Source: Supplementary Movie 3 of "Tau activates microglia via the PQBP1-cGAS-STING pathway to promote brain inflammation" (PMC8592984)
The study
The authors add recombinant human tau protein to mouse primary microglia, or inject it into mouse brain, and test whether the intracellular protein PQBP1 has a part in how microglia respond to it.

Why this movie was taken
It belongs to a live-imaging set comparing different forms of tau. Cultured primary microglia from normal mice were transfected to express PQBP1-EGFP (green). Non-polymerized Tau 410 carrying the point mutation P216A, which alters one of two candidate PQBP1-binding motifs, was labelled with TAMRA (red) and added to the medium at 0 h on the printed clock. Yellow or orange means green and red overlap. The grey image shows the cell bodies. Single panel, laser-scanning microscope, 60x objective. The clock runs from -18 h to 25 h, so the 87 frames are about 30 min apart (the methods state acquisition every 15 min). No scale is given.

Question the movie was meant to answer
Does the mutant tau signal appear in the microglia, when, in which cells and where, and how does it relate over time to the PQBP1-EGFP signal?

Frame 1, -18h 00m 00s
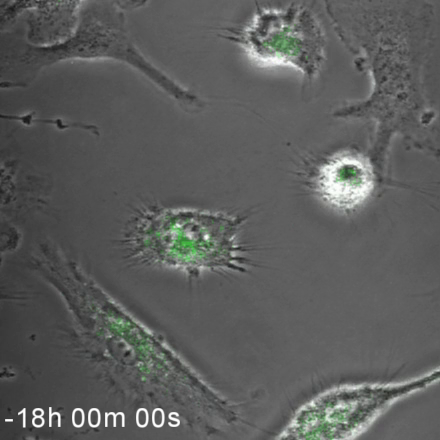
Microglia are the brain's resident phagocytes: they probe their surroundings, engulf proteins and debris, and pass this cargo through endosomes to lysosomes. Intracellular sensors can turn some of it into inflammatory signals. PQBP1 is known from other work as a largely nuclear protein linked to splicing, and also as a cytosolic sensor that detects HIV-1 DNA and signals through cGAS and STING. The experiment asks whether extracellular tau with one candidate PQBP1-binding motif altered still gets into these cells and reaches the PQBP1 pool.

Tau will not be added for another 18 h, and no TAMRA signal is visible, so this is the baseline. Five cells carry PQBP1-EGFP signal, while the flat, spread neighbours show none and are either untransfected microglia or another glial type. PQBP1-EGFP lies in grains and patches around the nucleus; in the elongated cell the nucleus, with its dark nucleoli, is largely free of it. That suggests a cytoplasmic pool, perhaps on or near vesicles, although overexpression or lysosomal autofluorescence could contribute.

The cells are adherent but differ in shape. The central cell bears a fringe of filopodia or retraction fibres, two are elongated, and one is rounded and thick, probably weakly attached or preparing to divide.

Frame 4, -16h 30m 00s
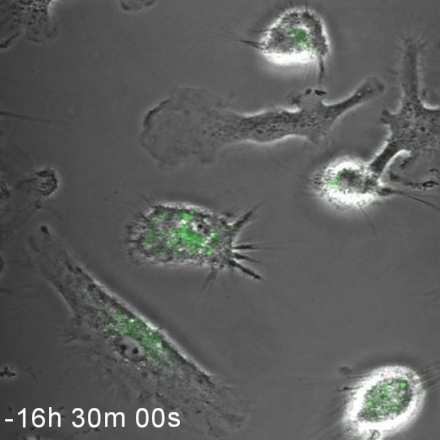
The untransfected cells are the motile ones here, while most PQBP1-EGFP cells stay put. One flat cell enters from the upper left behind a broad lamellipodium, trailing a narrow tail, and by -17 h its sheet reaches the upper and the rounded PQBP1-EGFP cells. Half an hour later, what is probably the same cell has reversed its polarity, with its lamella now facing back the way it came. Such a switch needs Rac-driven actin assembly to move to the other end, perhaps through contact repulsion, though spontaneous turning is possible. This speed and shape fit microglia better than astrocytes.

The lower elongated PQBP1-EGFP cell withdraws its long process and rounds up, probably by actomyosin contraction and loss of adhesion. The already rounded cell has not divided, which weakens the mitosis idea.

PQBP1-EGFP grains shift within the cytoplasm but still spare the visible nuclei. With no tau added, this motility and rounding are baseline behaviour, not a tau response.

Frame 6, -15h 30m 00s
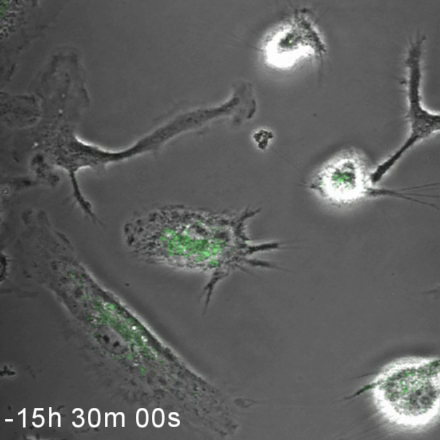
The untransfected microglia-like cell is switching between competing protrusions rather than holding one front. By -16 h its lamella spreads back to the left-hand cells and reaches the tip of the elongated PQBP1-EGFP cell. Half an hour later that part has shrunk to a thin process, while a new lamella extends away from the elongated cell and a small ruffle opens at the former tail tip. Loss of the protrusion after contact fits contact repulsion, with Rac-driven actin assembly probably restarting elsewhere, but one encounter cannot exclude spontaneous switching. A granular cluster now lies near the vacated path; it could be left by the cell or settled debris.

The untransfected cell at the right withdraws its broad sheet into narrow arms. The upper PQBP1-EGFP cell thickens and rounds, probably through contraction and weaker adhesion, so its dimmer signal may partly reflect focus.

In the central cell, PQBP1-EGFP gathers beside the still-spared nucleus, perhaps as organelles move inward. No TAMRA signal is visible, so these redistributions precede tau.

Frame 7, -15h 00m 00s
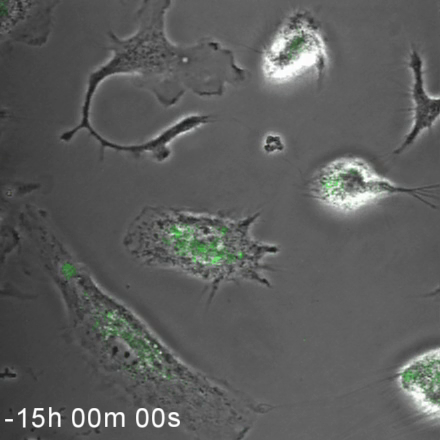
The untransfected microglia-like cell has resolved its competing protrusions. Its body has moved into the newest one, which now opens as a broad, thin lamella toward the upper PQBP1-EGFP cell. The losing arm has given up its terminal ruffle and become a thin, curved tail with a tapered tip. Probably Rac-driven actin assembly has concentrated at one front while myosin draws in the rest, although part of the tail still holds.

The untransfected cell at the right pulls its arm away from the rounded PQBP1-EGFP cell. That rounded cell begins to flatten, drawing out toward its long fibres, which argues for reversible loss of adhesion rather than death; its PQBP1-EGFP grains now lie mostly on the opposite side.

In the elongated cell, a compact PQBP1-EGFP focus appears near one end, well away from the nucleus. It could be clustered vesicles, an overexpression aggregate or an ingested autofluorescent particle. With no TAMRA signal, such foci can form without tau.

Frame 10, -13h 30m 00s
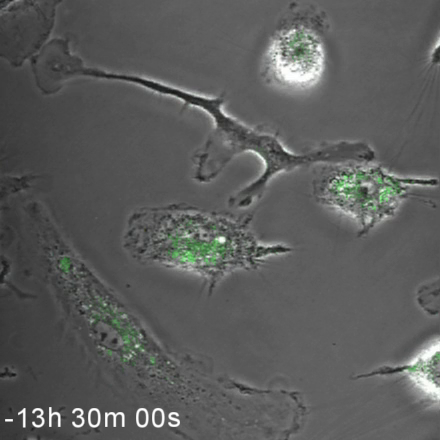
The untransfected microglia-like cell has not kept the single front it seemed to settle on. Its lamella carries the body past the upper PQBP1-EGFP cell by -14h 30m, then divides into arms by -14 h, one along the formerly rounded PQBP1-EGFP cell and another ending near the central cell. The stretched tail also reopens as a terminal lamella, so the earlier "losing" end could still restart actin assembly. Side-by-side contact without prompt withdrawal weakens obligatory contact repulsion. The granular cluster disappears as the lamella passes close by; uptake is possible, but so is detachment.

The rounded PQBP1-EGFP cell respreads, beginning before visible contact, which supports reversible adhesion loss. As it thins, PQBP1-EGFP grains appear on both sides of a spared nucleus, partly because more cytoplasm comes into focus.

The central cell gains a persistent refractile body, perhaps a vacuole or lipid droplet, and the elongated cell keeps its compact focus. No TAMRA signal is visible; all this is baseline.

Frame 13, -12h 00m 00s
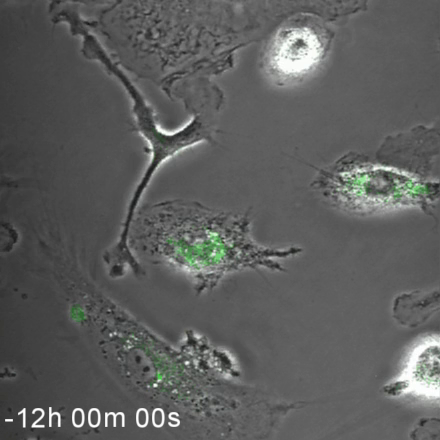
The elongated PQBP1-EGFP cell proves motile too, so the earlier contrast with migrating untransfected cells was too sharp. Its nucleus moves back along the cell's long axis by -12h 30m, then returns half an hour later, a reversal that probably needs actomyosin or microtubule motors to pull the nucleus. The compact PQBP1-EGFP focus shifts less, so the nucleus seems to pass it; if it is one object, it is not tightly tied to the nucleus. A granular, ruffled mass then appears on this cell's flank, perhaps active membrane or attached debris.

The microglia-like cell pulls back from the right-hand PQBP1-EGFP cell, spreads a lamella against the central one, then shrinks it to a slender process. Short branches come and go before three arms remain, consistent with local, competing actin assembly. A large flat cell spreads in from above.

PQBP1-EGFP fades in the upper rounded cell, probably through a focus change. The central cell's refractile body is no longer evident, making a stable inclusion less likely. No TAMRA signal is visible.

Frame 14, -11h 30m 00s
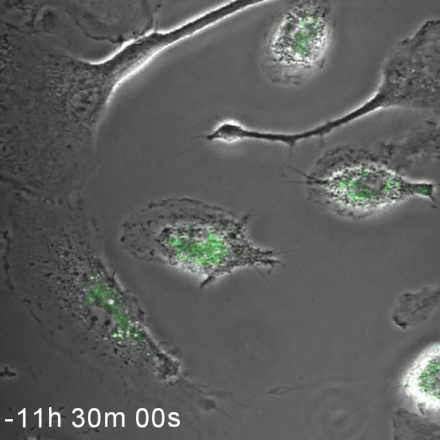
The elongated PQBP1-EGFP cell now polarizes strongly toward one end. It spreads a broad, thin sheet away from its narrowing rear, and its nucleus shifts toward that sheet while the rear becomes a short, granular tail. Probably actin assembly widens the front while myosin contraction draws in the rear; since the nucleus reversed only half an hour earlier, one frame cannot show that this direction will last. The flank mass is gone, and similar material lies at the tail tip, so it may have been ruffled membrane swept rearward, though detached debris is possible. The compact PQBP1-EGFP focus is no longer distinct, so it was transient or has dispersed, merged or left focus; the signal now flanks the nucleus.

The three-armed microglia-like cell has abandoned the central cell. It may be the one now spreading at the right with a long, bulb-ended tail, but the half-hour gap leaves its identity uncertain, since another flat cell has spread in at the left.

The upper PQBP1-EGFP cell flattens and its signal returns, supporting a focus or thickness effect behind the earlier fading. No TAMRA signal is visible.

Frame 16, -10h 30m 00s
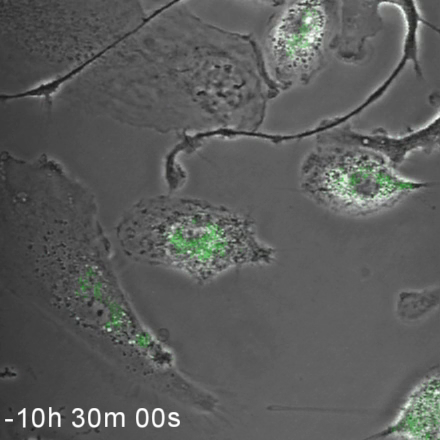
The elongated PQBP1-EGFP cell is oscillating between two ends rather than migrating in one direction. By -11 h its broad sheet narrows and its tail opens into a lamella; half an hour later the sheet has returned and the tail is again granular and tapered. Both ends probably stay competent for actin assembly, with actomyosin contraction pulling in whichever loses. A compact PQBP1-EGFP patch lies at the sheet-side end at -11 h, then near the tail, probably because organelles carrying or trapping it move with the cytoplasm, though these may be separate patches.

The rounded PQBP1-EGFP cell at the lower right flattens by -11 h and sends out a pointed arm, another case of reversible rounding. The bulb-ended tail first opens as a small lamella, then bends to the central cell's edge, so it behaves as a probing process. A large, thin untransfected cell spreads to the upper PQBP1-EGFP cell. No TAMRA signal is visible.

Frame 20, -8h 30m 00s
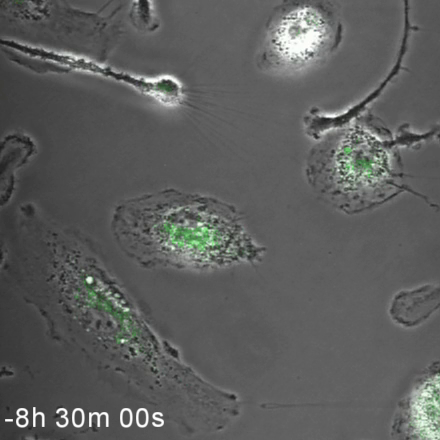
The large flat cell is pulling itself in. Its sheet narrows to an arm with a rounded lamella at -9h 30m, which collapses by -9 h into a thick process fringed by retraction fibres, probably as myosin contraction outpaces loss of adhesion. By -8h 30m its swollen tip shows PQBP1-EGFP signal, so my "untransfected" label may be wrong: weak expression could become visible as cytoplasm piles up, although autofluorescence is possible.

The long probing process abandons its far segment. A small lamella forms at its bend, and half an hour later a new ruffled end lies against the right-hand PQBP1-EGFP cell. A second arm leaves that cell and returns, so contact does not bring lasting repulsion.

The right-hand cell absorbs its pointed tail and spreads into a disc. PQBP1-EGFP from the tail gathers centrally, probably carried with the cytoplasm. The upper cell rounds, and its signal fades again. No TAMRA signal is visible.

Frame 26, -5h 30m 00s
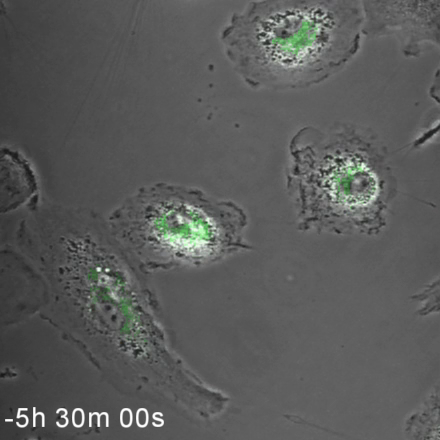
The upper PQBP1-EGFP cell is recovering from its rounded state: it flattens within half an hour, then keeps spreading into a broad disc, probably as renewed adhesion lets actin push the margin outward. Its PQBP1-EGFP returns as a patch on one side of a spared nucleus. The right-hand cell shows a similar one-sided patch, perhaps the Golgi and endosome region around the centrosome.

That right-hand cell throws up a folded ruffle at -7h 30m, contracts by -7 h, then ruffles from the other side, ending with a curved membrane fold. Such folds can close into macropinosomes, though no closure is seen. Both neighbouring arms withdraw, one only after renewed contact.

The elongated cell draws in its far end at -6h 30m and re-extends it. A cell from above spreads, leaves, and a fibre-fringed process touches the elongated cell before retracting. PQBP1-EGFP-channel signal appears in the spread cell too, so piled-up cytoplasm is not required to see it. No TAMRA signal is visible, so vigorous ruffling precedes tau.

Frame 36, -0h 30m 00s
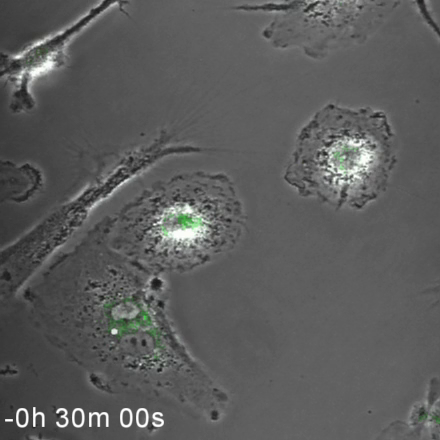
The untransfected flat cell makes the largest excursion of this last stretch before tau. It spreads against the central cell by -4 h, and within an hour its lamella reaches the right-hand PQBP1-EGFP cell, ending in a thick ruffle there. It then withdraws, leaving retraction fibres, and collapses to a spindle by -0h 30m, probably as myosin contraction overtakes actin-driven spreading. The right-hand cell had already contracted before contact, so the lamella did not trigger that, and it later respreads.

The elongated cell sends a blunt arm past the central cell at -4 h, draws it in, then fans out. A pale oval body enlarges beside its nucleus, and PQBP1-EGFP now borders both. This is probably a swollen endosome or macropinosome, although a second nucleus is possible.

In the central cell, PQBP1-EGFP narrows to a patch near the nucleus; it also dims in the right-hand cell, perhaps through focus. No TAMRA signal is visible, so vacuole-like bodies and perinuclear PQBP1-EGFP clustering cannot by themselves be read as tau responses.

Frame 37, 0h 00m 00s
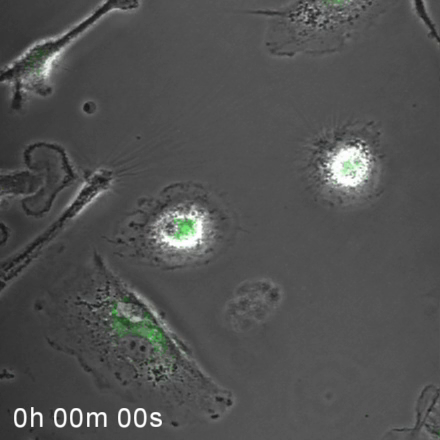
Several microglia pull in their margins at the time of tau addition. The right-hand PQBP1-EGFP cell goes from a ruffled disc to a compact body ringed by retraction fibres, its thick centre more refractile. The central cell narrows more mildly, and the untransfected spindle shortens, leaving fibres where its tip had been. Actomyosin contraction probably outpaces adhesion. Handling during addition (flow, cooling, fresh medium) could trigger it, and the loose, out-of-focus body now beside the central cell fits disturbed medium. However, these cells also contracted before tau, and a neighbour at the left opens a curved lamella, so the response is not uniform.

The elongated cell loses contact with the central cell and pulls its facing edge taut. Its PQBP1-EGFP gathers between the nucleus and the pale oval body, and the central cell's signal becomes more compact, probably because cytoplasm is drawn inward, though focus may contribute. No TAMRA signal is visible, so nothing here shows tau binding or uptake yet.

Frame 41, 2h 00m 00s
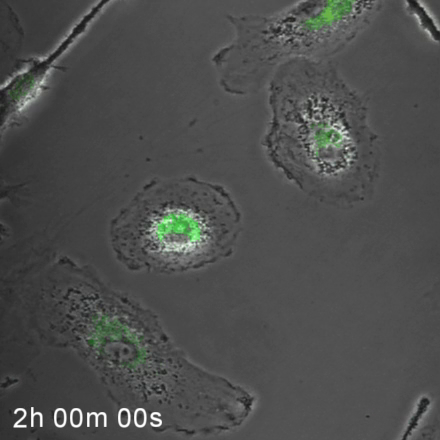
The first microglia begin to show tau within two hours of its addition. In the upper PQBP1-EGFP cell a faint TAMRA signal appears inside the existing perinuclear patch at 1h 30m and is slightly stronger at 2 h; the right-hand cell may carry a trace by 2 h. The central cell's equally bright PQBP1-EGFP shows none, which argues against EGFP bleed-through. Uptake is therefore early but uneven, probably by endocytosis, and in the upper cell PQBP1-EGFP was gathered there before tau arrived.

The contraction at tau addition reverses, so it was transient and fits a handling response, though spontaneous cycling remains possible. The central cell rebuilds a continuous lamella by 0h 30m. The right-hand cell spreads sharply by 1 h and meets the upper cell's advancing edge by 2 h. The untransfected spindle keeps withdrawing, so recovery is not universal.

In the elongated cell, a small dark vesicle ringed by PQBP1-EGFP lies where the pale oval body was at 0h 30m; a dense PQBP1-EGFP focus then sits farther out on the same side at 1 h and fades by 2 h. Both may be stages of one shrinking macropinosome or endosome, which makes a second nucleus unlikely. No tau is detectable in this cell.

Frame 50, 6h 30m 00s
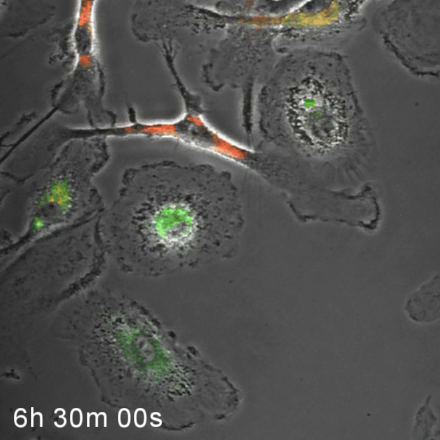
More microglia now take up detectable TAMRA-tau, at very different rates, so altering the P216 motif does not prevent uptake. In the upper PQBP1-EGFP cell, tau builds within the perinuclear patch, becoming evident by 4-4h 30m and about as strong as the EGFP signal by 6 h. A dim PQBP1-EGFP spindle at the left carries faint tau by 3 h. Narrow processes and motile cells without evident PQBP1-EGFP show tau from 4h 30m, and one has it around its nucleus at 6 h. Tau stays out of the thin lamellae, which favours endocytic or macropinocytic cargo bound for late endosomes and lysosomes over surface-bound protein.

By 6h 30m a spindly, branched cell, probably the spread one from 6 h, holds dense tau on both sides of its nucleus. Contraction probably concentrates that signal, so the jump is not all new uptake.

In the right-hand cell a compact, phase-dense PQBP1-EGFP focus appears beside the nucleus at 2h 30m, and weak tau overlaps it and its surroundings. The left-hand PQBP1-EGFP cell has mixed tau grains. The central cell, with bright PQBP1-EGFP, gains only a trace at 6-6h 30m, and the dimmer elongated cell shows almost none, so expression level alone does not set uptake. Overlap could mean shared compartments or stacked organelles, not binding.

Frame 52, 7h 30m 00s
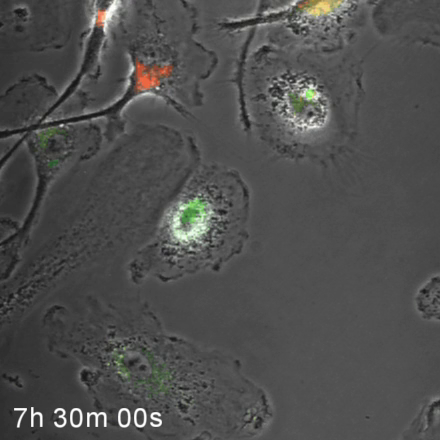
The tau-loaded branched microglia keeps its cargo while reorganizing its whole body, so the dense TAMRA signal is not just a product of contraction. It stays narrow at 7 h, with a small lamella opening on its left side. By 7h 30m what is probably the same cell has given up its right-hand arm and spread toward the opposite side, yet tau remains bright in one patch beside the nucleus. Dynein-driven gathering of late endosomes and lysosomes could explain this, as could the two clusters being swept together. The thin lamella again lacks tau.

Mixed signal near the nucleus in the right-hand cell, including its compact focus, and sparse grains in the elongated cell may mark modest uptake, while the left-hand cell's mixed grains fade, through dispersal, focus or detection limits. The upper cell keeps its strong perinuclear overlap.

A large cell whose visible part carries no tau pushes a broad lamella along the central cell, which narrows and shifts away. The central cell's PQBP1-EGFP compacts beside the nucleus while its tau trace stays weak, so this clustering does not track tau load.

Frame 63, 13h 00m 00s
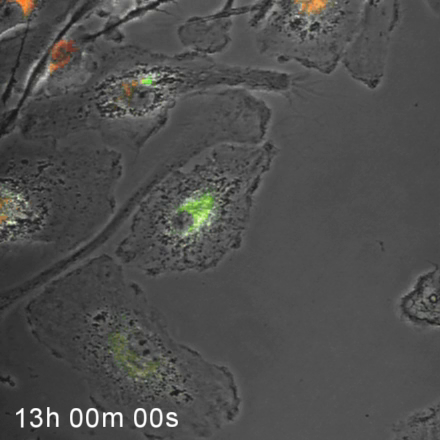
The slower microglia are now catching up, so uptake of mutant tau continues and cells differ in pace. In the central cell, tau stays low until about 10h 30m, then the PQBP1-EGFP crescent becomes clearly mixed by 11-11h 30m as the cell flattens; its TAMRA-to-EGFP ratio goes from about 0.3 to nearly 0.5. High PQBP1-EGFP therefore delays or accompanies slow loading here but does not exclude tau. The elongated cell's perinuclear grains turn increasingly mixed by 12-13 h.

In the right-hand PQBP1-EGFP cell, which migrates toward the left, tau grains stand out beside the nucleus by 9 h and more clearly by 11-12 h. Its compact PQBP1-EGFP focus carries little tau at 11-12 h, so the two mark partly separate compartments at that time. The upper cell's patch becomes tau-dominated, probably through accumulation in late endosomes and lysosomes, although EGFP loss is possible. The left-hand cell's mixed signal is back by 8 h, so its earlier fading was not clearance.

The large lamella probably belongs to a cell whose perinuclear PQBP1-EGFP and tau enter view by 9h 30m. Its sheet extends far by 10 h and narrows by 11 h. At 8h 30m, a narrow motile process carries tau, so cargo can leave the perinuclear region or move with the cell body.

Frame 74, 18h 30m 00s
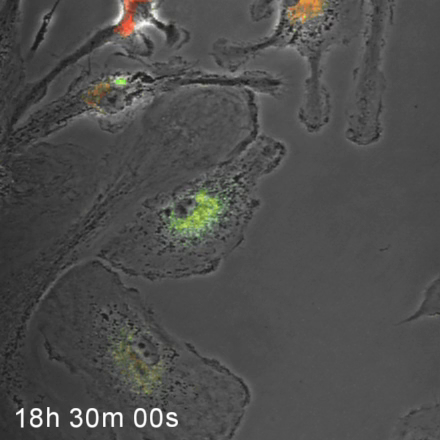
The slower microglia hold their tau with little further loading over this interval. The central cell's PQBP1-EGFP crescent, already mixed at the start, stays so, with a TAMRA-to-EGFP ratio of about 0.4-0.55. The lower elongated cell keeps mixed grains beside its nucleus. Both nuclei remain spared, which fits slow delivery to perinuclear late endosomes and lysosomes.

In the cell with the compact PQBP1-EGFP focus, tau accumulates alongside, and the focus itself gains TAMRA signal, from about 0.3 of its EGFP signal at 13h 30m to 0.4-0.5 at 16-18 h, while its EGFP stays bright. Tau may be entering this compartment slowly, or tau-bearing vesicles may be docking on or lying over it; it remains poorer in tau than the grains beside it.

Cargo can also lie far forward. A mixed patch sits in the leading lamella beside the central cell at 15 h. By 16h 30m, as that sheet retracts, a spindle-like process holds tau toward its tip with PQBP1-EGFP behind. Motor-driven vesicle transport could do this, though a second, overlapping cell is possible.

The brightest tau-loaded cell at the top contracts into a refractile body, which probably concentrates its signal.

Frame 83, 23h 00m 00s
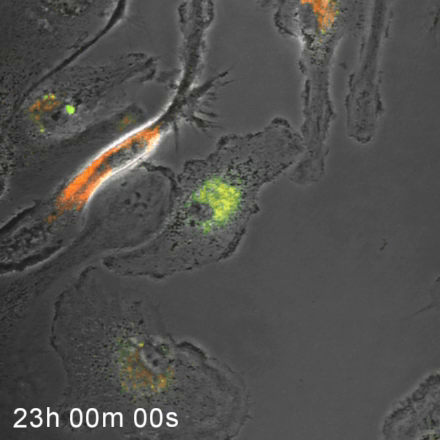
The microglia keep their tau for many hours without visibly clearing it, and strongly loaded cells still migrate. One enters from above by 21h 30m with mixed tau and PQBP1-EGFP signal cupping its spared nucleus. Its lamella meets the central cell and thickens into ruffled folds. By 23 h probably the same cell has squeezed past as a spindle, with retraction fibres behind and signal along both sides of its nucleus. Perinuclear endolysosomes probably travel with the nucleus as actomyosin contraction reshapes the cell.

The broad lamella beside the central cell narrows by 20 h; at 21 h tau appears near its tip, where no nucleus is visible, and remains there as it withdraws. This supports forward cargo transport, although narrowing may concentrate sparse vesicles.

The central cell loads further: the TAMRA-to-EGFP ratio of its patch climbs from about 0.5 at 19 h to 0.7 at 23 h. The lower elongated cell's patch becomes slightly tau-dominated. The compact PQBP1-EGFP focus also gains TAMRA signal, from about a third to over half of its EGFP signal, so prolonged exposure is bringing tau into or onto it, though it still holds proportionally less than the neighbouring grains.

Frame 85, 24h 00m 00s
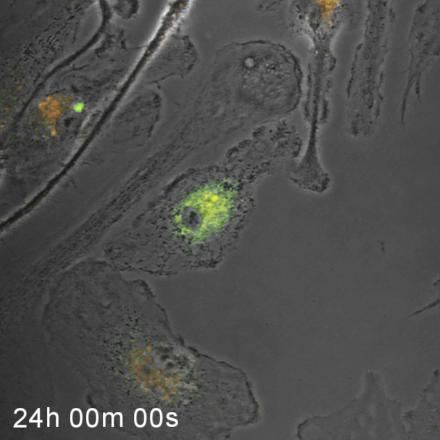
The heavily loaded microglia carries its tau store away with its nucleus. By 23h 30m both have slid along the spindle to the edge of view, and by 24 h they have left, while a long, taut process still spans their path. Sparse tau grains remain in that process, so most cargo travels with the cell body but some vesicles lie far from it. Myosin contraction and nuclear pulling by motors probably move the body before the rear adhesion lets go.

The broad arm beside the central cell, now without obvious tau, pushes well past it. Its tip becomes granular with a vacuole-like body, perhaps from ruffling and fluid uptake, though a nucleus moving in is possible. The lower elongated cell pulls one side into a point and re-spreads it within half an hour, its tau patch intact.

In the cell with the compact PQBP1-EGFP focus, scattered tau grains gather into a tighter perinuclear cluster, consistent with dynein-driven endolysosome clustering. The focus stays spatially distinct from that cluster but keeps its own TAMRA signal, about half its EGFP signal. The central cell keeps its mixed patch.

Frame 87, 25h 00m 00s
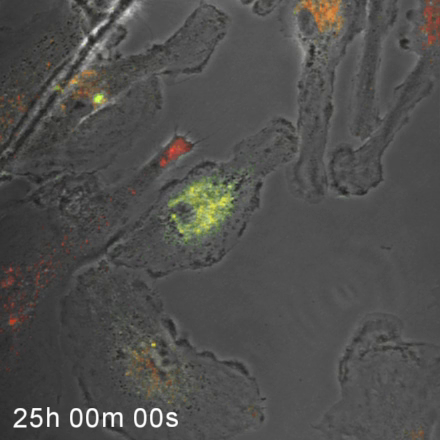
The microglia end the sequence still migrating and still holding mutant tau. The broad arm beside the central cell collapses within half an hour, leaving retraction fibres, and a dense TAMRA-tau cluster without visible PQBP1-EGFP appears at its tip, then brightens as the tip narrows. More tau grains emerge toward the cell's rear. Contraction probably packs together vesicles too sparse to see in the thin sheet; vesicle transport or a focus change could add to this.

Two other tau-loaded cells advance from above: one, probably the upper PQBP1-EGFP cell that showed tau first, widens its stalk as its nucleus and mixed perinuclear patch move forward, while the right-hand one, mostly tau, opens a rounded lamella at its arm's end.

The compact PQBP1-EGFP focus now abuts the tau cluster and its TAMRA share is higher still, about 0.7-0.8 of its EGFP signal. This continues its slow gain, though overlap in depth adds uncertainty, as a bright process crosses it at 24h 30m. The central cell keeps its mixed patch beside a spared nucleus. P216A tau thus enters and persists, but co-signal does not establish PQBP1 binding.

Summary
Microglia continually probe and reshape, and carry ingested cargo through endosomes toward lysosomes. From -18 h to 0 h, these cells spread, contract, ruffle and reverse direction without tau, while PQBP1-EGFP signal shifts in perinuclear grains and patches that spare visible nuclei. Several cells contract at 0 h and mostly respread by 2 h, possibly a handling response. TAMRA-tau is faintly detectable by 1h 30m-2 h in the upper PQBP1-EGFP cell, evident there by 4-4h 30m, and dense in some neighbours by 6h 30m. The central cell, with bright PQBP1-EGFP, gains only a trace at 6-6h 30m; its patch is clearly mixed by 11-11h 30m and loads further to 25 h. Tau grains gather near nuclei, travel with migrating cell bodies and sometimes lie far out in processes, which fits endocytic or macropinocytic uptake and probable endolysosomal storage. Signal persists to 25 h and loaded cells still migrate. Persistence need not mean intact tau: tau probably remains in the medium, a dye may outlast its protein, and iPSC-derived microglia digest monomeric tau effectively (PMC13053939).

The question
The movie answers partly. P216A tau appears in microglia with and without visible PQBP1-EGFP: faintly from 1h 30m, evident in several by 4-6h 30m, and clear in slower cells by 11-13 h. It lies mainly in perinuclear cytoplasm; 6h 30m, 11h 30m and 25 h show this best. The most heavily loaded cells show little PQBP1-EGFP, and the bright central cell loads slowly. This is a tendency, not a rule: the upper cell, equally bright, takes up tau first, and the dimmer elongated cell is slow. In several cells tau builds within an existing PQBP1-EGFP patch, so its arrival need not recruit PQBP1. Shared compartments or overlap in depth could explain co-signal, so binding is not shown. In the companion movie of non-polymerized Tau 410 described without the mutation, tau becomes widespread within about 1h 15m, so uptake looks slower here; one field each, with unknown display settings, cannot establish this.

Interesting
1. PQBP1-EGFP signal spares nuclei from -18 h, although PQBP1 is known from other work as largely nuclear. The authors' description of a companion movie places these dots in the ER; trapped overexpressed protein or lysosomal autofluorescence could contribute. The pattern is certain, its cause is not. Untransfected and EGFP-only controls, an ER marker and endogenous PQBP1 staining would test this.

2. A compact, phase-dense PQBP1-EGFP focus appears in the right-hand cell at 2h 30m. It carries little tau at 11-12 h, then gains TAMRA signal steadily, from about 0.1 of its EGFP signal to over 0.5 by 22 h and 0.7-0.8 by 25 h. It could be a compartment slowly fusing with tau-bearing lysosomes, or an aggregate that binds tau or is coated by vesicles. I am fairly sure of the gain, provided the focus is one object. Z-stacks with LAMP1, p62 and Golgi markers would help.

3. A dense tau cluster without visible PQBP1-EGFP occupies a process tip at 25 h, far from any visible nucleus; a similar one appears beside the central cell at 21 h. It could be outward-transported cargo, perhaps awaiting release, or vesicles packed by contraction, since both appear as a sheet narrows. The location is clear, the mechanism a guess. Faster imaging with LAMP1 and kinesin inhibition would test transport, and pHluorin-LAMP1 would test exocytosis.

